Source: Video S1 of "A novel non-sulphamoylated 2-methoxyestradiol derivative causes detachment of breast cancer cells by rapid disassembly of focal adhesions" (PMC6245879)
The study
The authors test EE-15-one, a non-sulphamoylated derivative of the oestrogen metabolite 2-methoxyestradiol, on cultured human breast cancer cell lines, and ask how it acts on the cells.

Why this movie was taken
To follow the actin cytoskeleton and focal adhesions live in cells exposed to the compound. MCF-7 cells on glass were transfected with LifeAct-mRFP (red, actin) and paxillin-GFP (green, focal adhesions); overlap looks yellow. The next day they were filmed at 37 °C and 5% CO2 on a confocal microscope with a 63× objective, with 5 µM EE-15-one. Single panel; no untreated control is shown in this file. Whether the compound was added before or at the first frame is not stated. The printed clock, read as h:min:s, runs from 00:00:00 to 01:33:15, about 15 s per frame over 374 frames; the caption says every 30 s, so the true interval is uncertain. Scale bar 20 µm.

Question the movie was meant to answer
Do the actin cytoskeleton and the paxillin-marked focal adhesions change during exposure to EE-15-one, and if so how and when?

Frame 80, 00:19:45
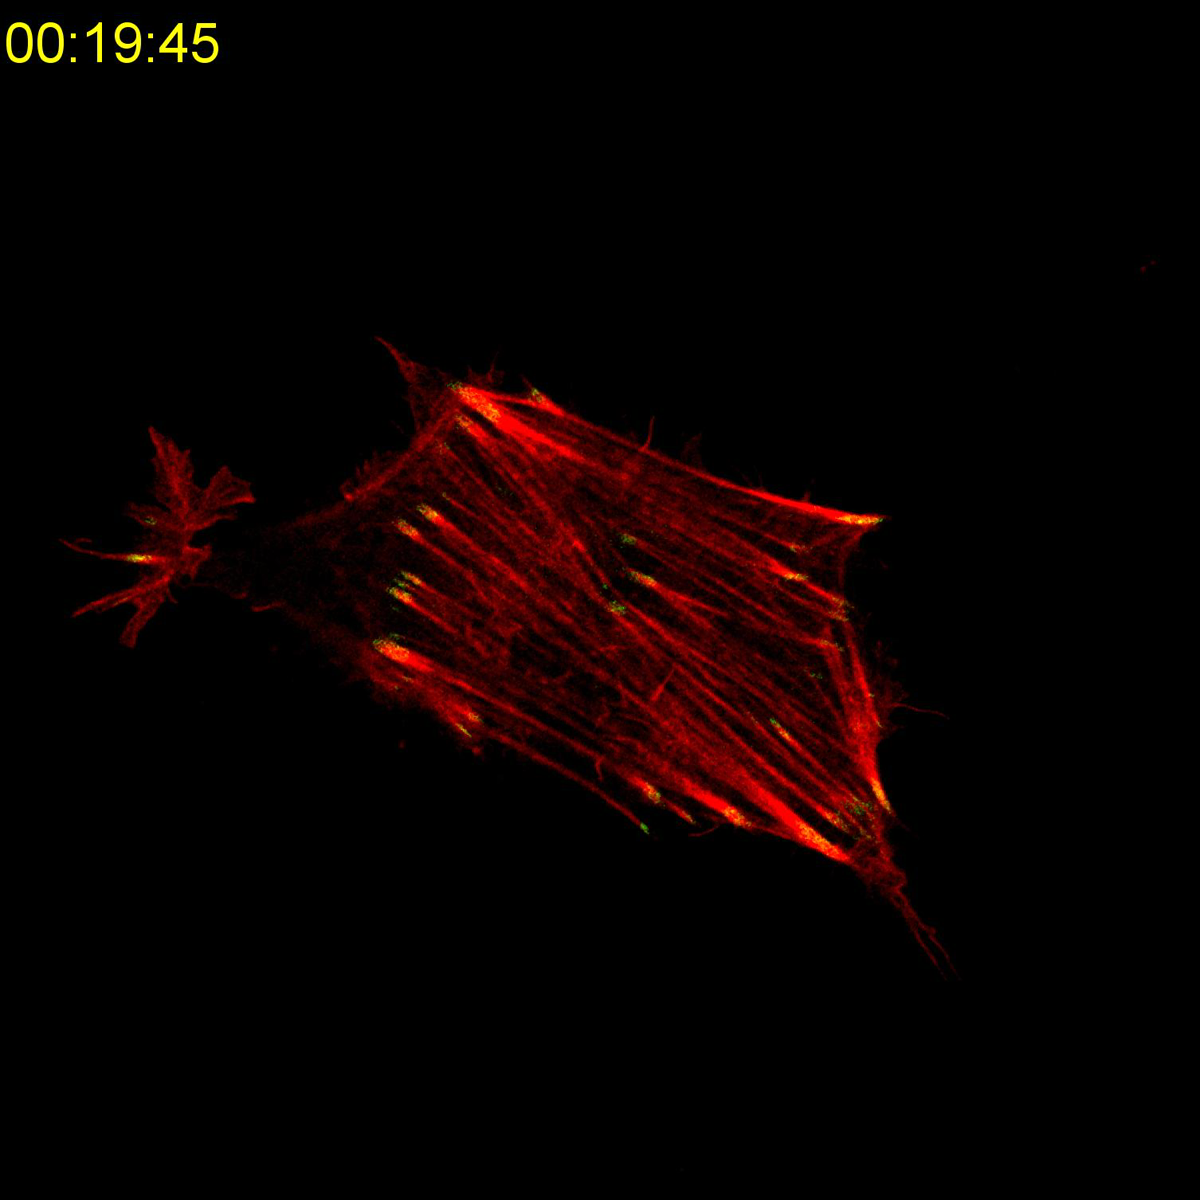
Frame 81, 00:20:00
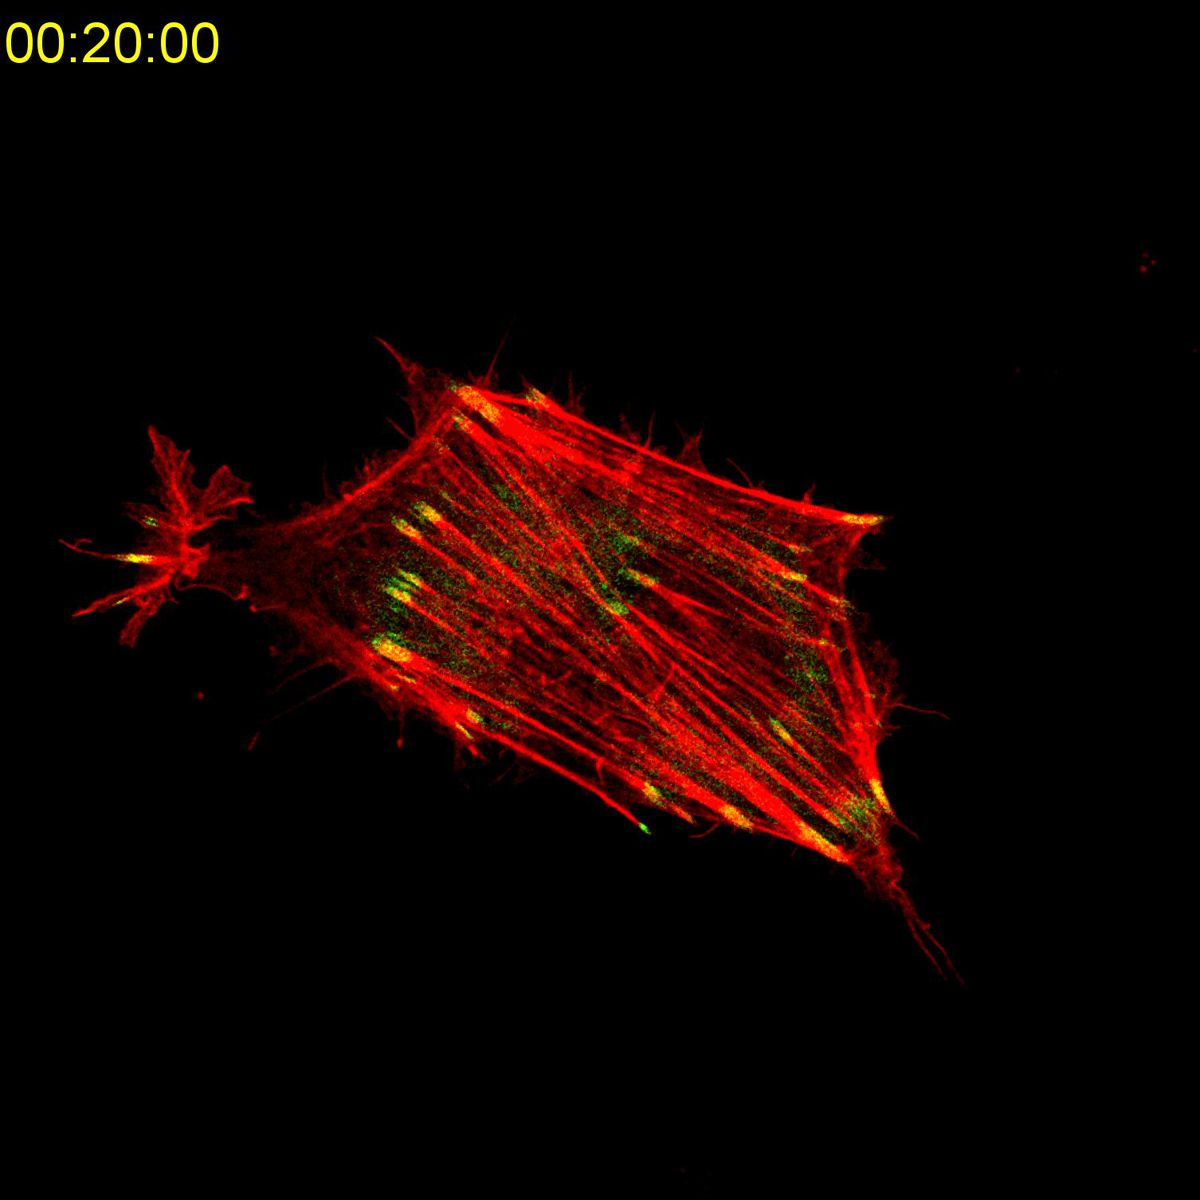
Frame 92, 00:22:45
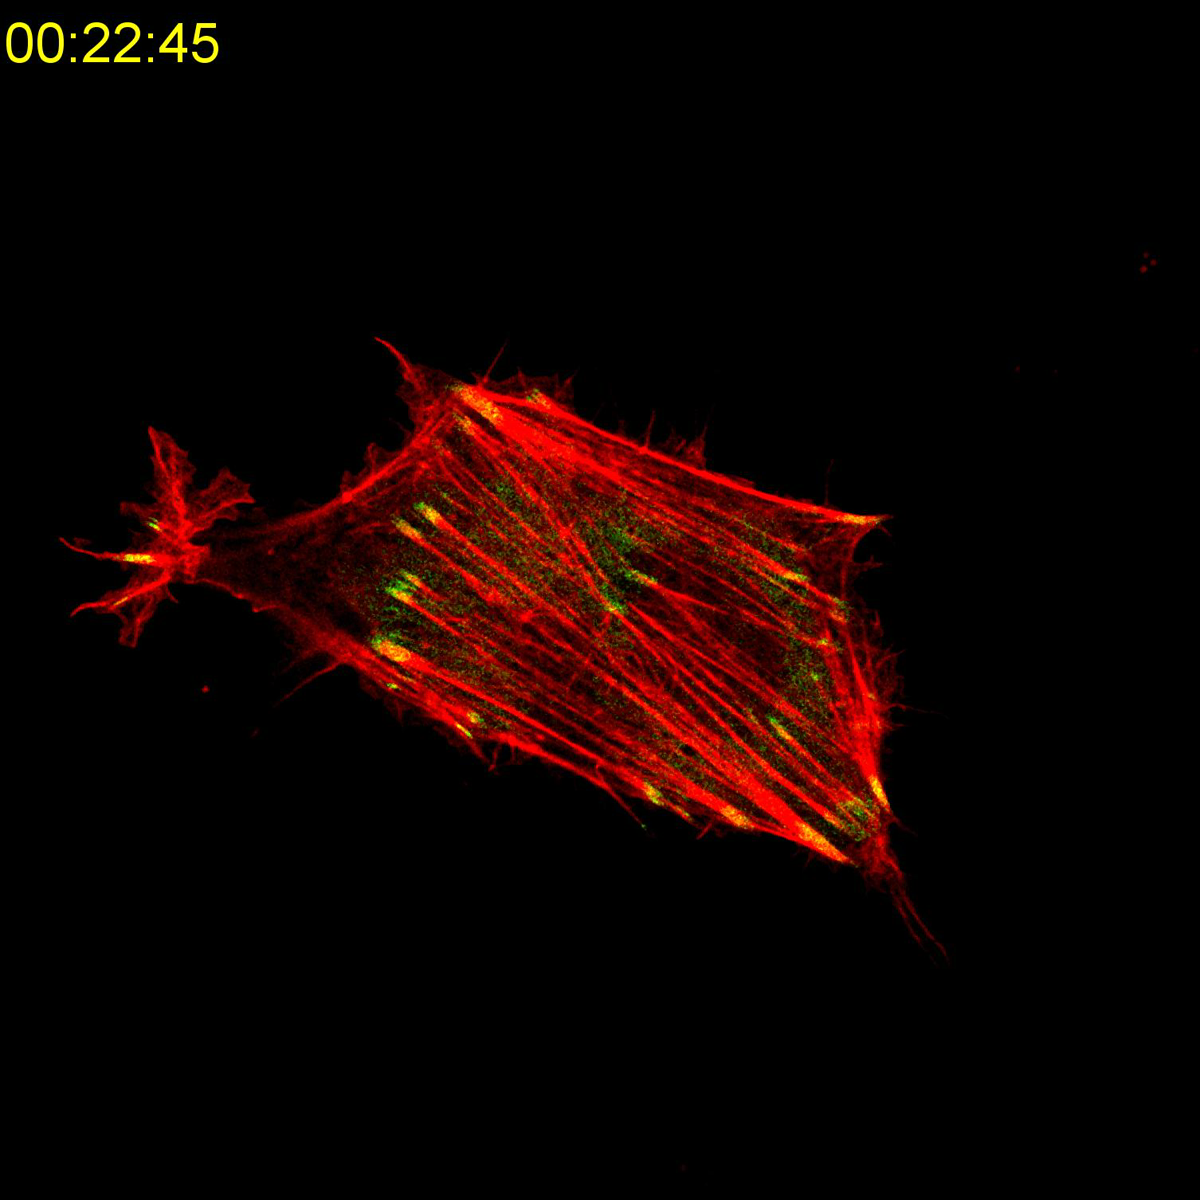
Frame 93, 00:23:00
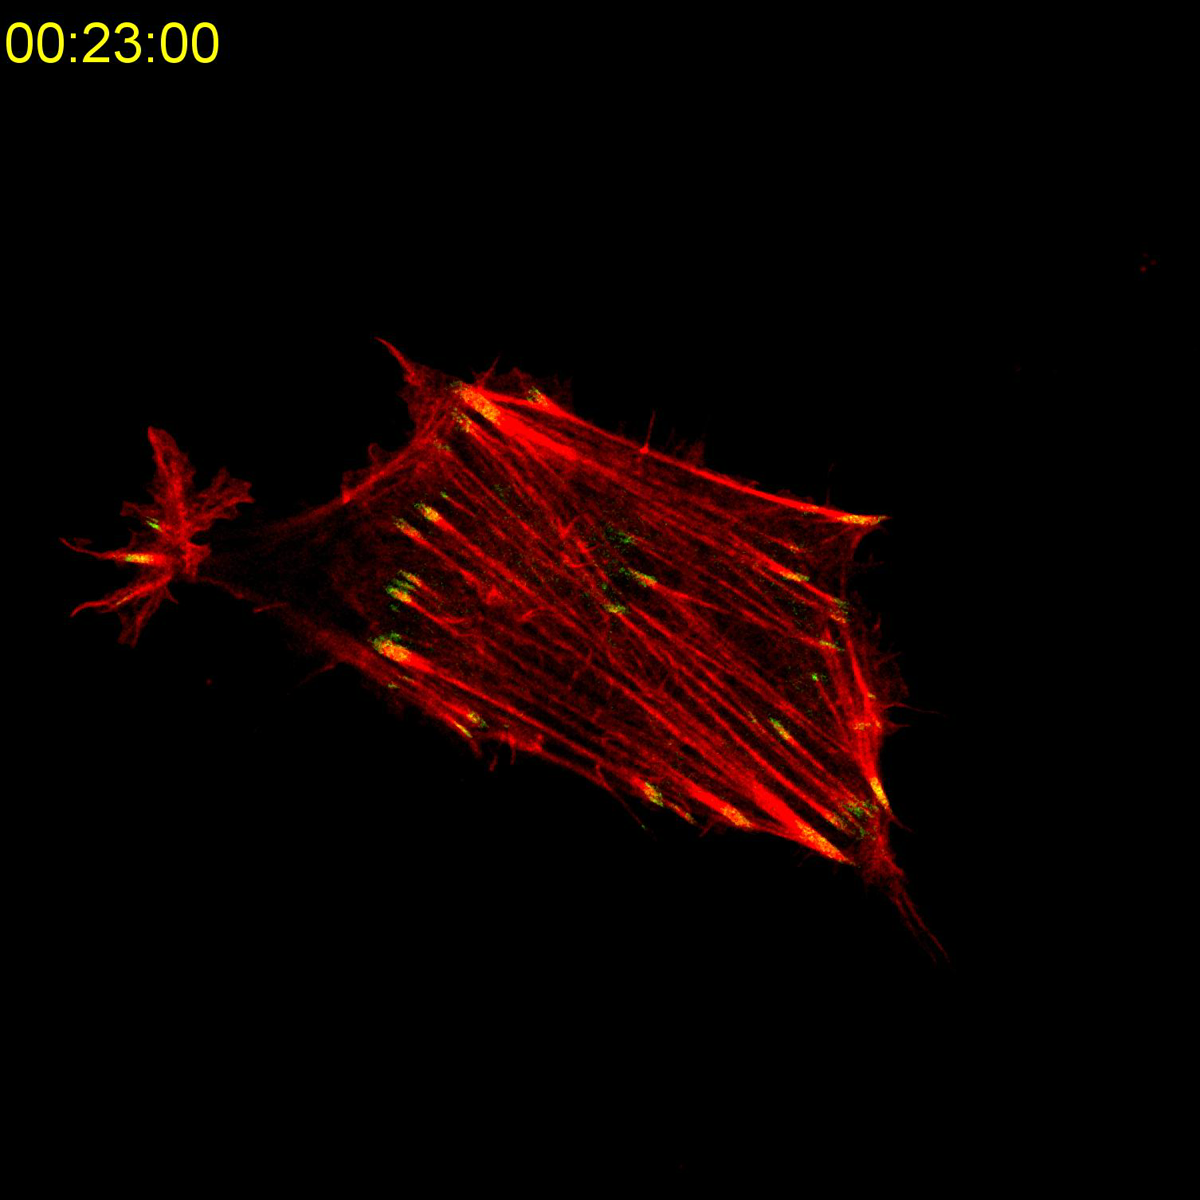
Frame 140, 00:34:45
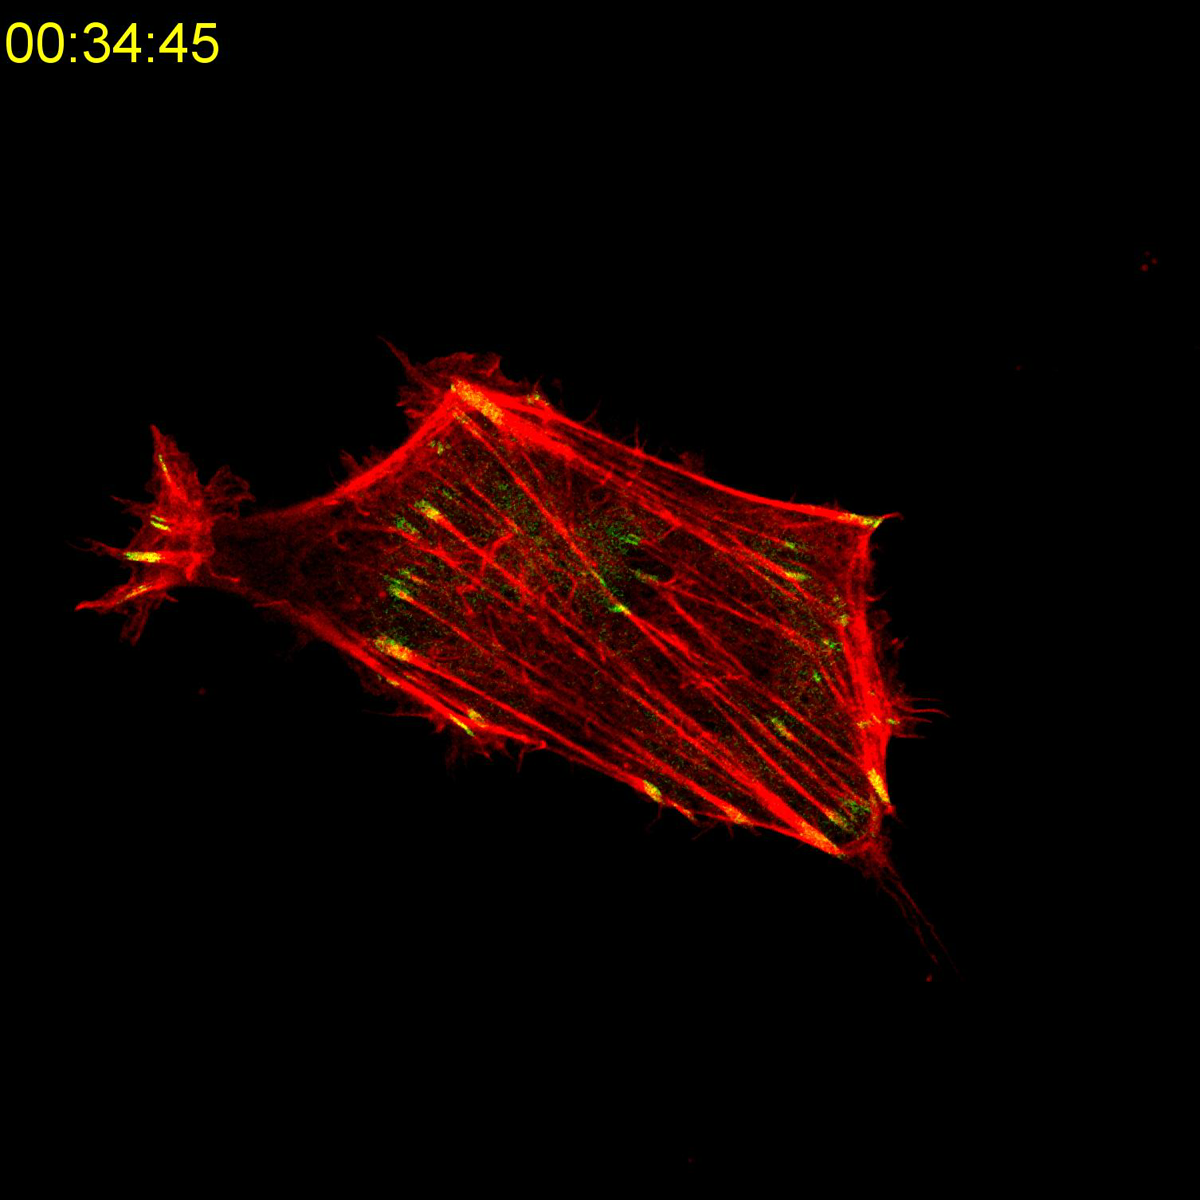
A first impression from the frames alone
A parallel stress-fibre array gives way to short, curly, constantly rearranging actin bundles while the cell stays spread. Seen: at frame 1, close-set straight fibres fill the body. Curved filaments a few micrometres long become obvious from about frame 80 and are the most conspicuous interior actin from about frame 214. They differ between sampled frames and are sharpest when paxillin plaques are sharp, so they are probably basal. Known: stress fibres normally need myosin tension to stay straight, and cells that simply lose contractility often lose shape. Inference: tension has fallen locally under the body while rim tension persists. The curls could be slack fibre fragments, newly nucleated bundles (formin-type), or ventral membrane ridges. Gradual unmasking as the fibres thin may exaggerate their appearance.

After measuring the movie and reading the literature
Straight actin cables yield to restless curly bundles
In the one drug-treated breast cancer cell filmed, straight actin cables under the cell body thin out while short, often curved actin bundles become more prominent there and keep rearranging, and the cell stays spread; no untreated cell was filmed, so the cause is untested.

What cannot be settled comes first: this is one cell in one movie, with no vehicle movie, myosin, traction, nucleator or membrane marker. Cause and mechanism are untested. The only available depth test was not significant in frames 191-374, when curls dominate.

What is seen: the cell starts with a close-set parallel array of stress fibres and ends with a few straight fibres, a strong rim and short, often curved bundles beneath the body. Interior alignment falls from 0.55 to 0.24; the off-axis to on-axis ratio triples, 0.31 to 0.93. Spread area fluctuates and is about 15% lower at frame 361 than at frame 1. Scattered off-axis filaments already exist by frame 22, so the shift is gradual.

The reader's fear of unmasking is justified. Late curls pasted into frame 1 are recovered only 11-30%, and absolute off-axis signal is nearly flat: most of the change is loss of straight fibres. Against pure unmasking, off-axis density in gaps of matched background rises from 0.2-0.4 to 0.75-0.78 um per um2, though those gaps change place and grow in area. I conclude part unmasking, part real increase.

The interior rearranges: mid-body correlation after four frames falls from 0.88 to 0.44, while the rim keeps 0.77 late. Curls move, branch, touch fibres and vanish. But off-axis bundles are not measurably shorter-lived late than early, so faster turnover of the curls themselves is not claimed. Relative off-axis density holds for the last 27 clock minutes, favouring renewal over debris (inference); some fibre ends do hook, so fragments may contribute. Basal position is probable, from curls under the nucleus near the adhesion plane.

The paper reports severed, thinning, disorganised fibres and loss of tension; its Fig 5b shows the curls in this same cell at 1:30 without comment. The nearest known result is FAK-null fibroblasts, which keep peripheral fibres and show transient reticulated central actin after Rho-kinase inhibitor washout; FAK phosphorylation also falls with this compound. Dynamic ventral meshes and actin stars occur in untreated cells, and actin nodes follow fibre loss in latrunculin. What remains new is the time course in this one cell: a real but expected case of a known kind. The decisive test is vehicle-treated LifeAct cells in TIRF with myosin and membrane markers.

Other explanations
1) Unmasking of a cortex unchanged from the start, as sole cause: about 22%. For: pasted curls mostly unrecoverable at f1; flat absolute off-axis signal; no faster off-axis decay late. Against: matched-gap rise; native counts below injected ones at f61-96.
2) Slack or severed stress-fibre fragments as main source: about 12%, probably a contributor. For: fibre ends hook and bright nodes sit on fibres (f292-307); the authors write 'severed'. Against: plateau of curls late; I followed no fibre from break to curl (0 events followed through).
3) Dorsal microvilli/filopodia or ventral membrane ridges: about 6%. For: early filaments resemble edge filopodia. Against: curls seen under the nucleus; no membrane marker, so not excluded.
4) LifeAct, light exposure or ordinary behaviour rather than compound: a rival for cause, compatible with any of the above, not excluded (0 vehicle movies).
5) Focus, bleaching and display scaling: affect visibility throughout; insufficient alone, given the orientation change.

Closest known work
Nearest: PMC5694213 (opened passages): live TIRF of FAK-null fibroblasts, few central and strong peripheral fibres; after Rho-kinase inhibitor washout reticulated central actin increases (0-57 min), does not converge into stress fibres, then disappears (61-91 min). Same: weak FAK signalling, rim bundles kept, disordered central network. Differs: genetic FAK loss, fibroblasts, washout. Left as new: only the time course and rearrangement in one EE-15-one-treated MCF-7 cell.
PMC7877910 (opened passages): ventral cortex of LifeAct U2OS cells and MEFs is gathered by myosin pulses into cortical stress fibres, preferentially under the nucleus; blebbistatin nearly abolishes it. Same plane; assembly rather than loss.
PMC5316839 (opened passages): Arp2/3-driven vortices, stars (about 5 um) and asters in untreated HeLa cortex; vortices insensitive to Y-27632. Similar scale and branching; arises during adhesion.
PMC5070803 (opened passages): latrunculin A removes stress fibres, then actin nodes appear; filaments grow from DAAM1 nodes on washout. Similar order; different drug and form.
PMC5708734 (opened passages): small Arp2/3-dependent actin clusters on a cortical mesh; smaller than these curls.

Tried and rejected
Fixed-threshold off-axis density changes little (0.72 to 0.93) and does not by itself support the claim. Relative-contrast density rises spuriously in dim frames (f259 1.11), so matched gaps and injection were used. Straightness rejected: pixel counts confound it with orientation. Haze test for depth not significant in f191-374. Persistence does not separate off-axis from on-axis late, as the on-axis class includes curls along the axis. First injection run gave no output and an import failed; rerun in a check. Two last searches were refused, so the literature check is limited.

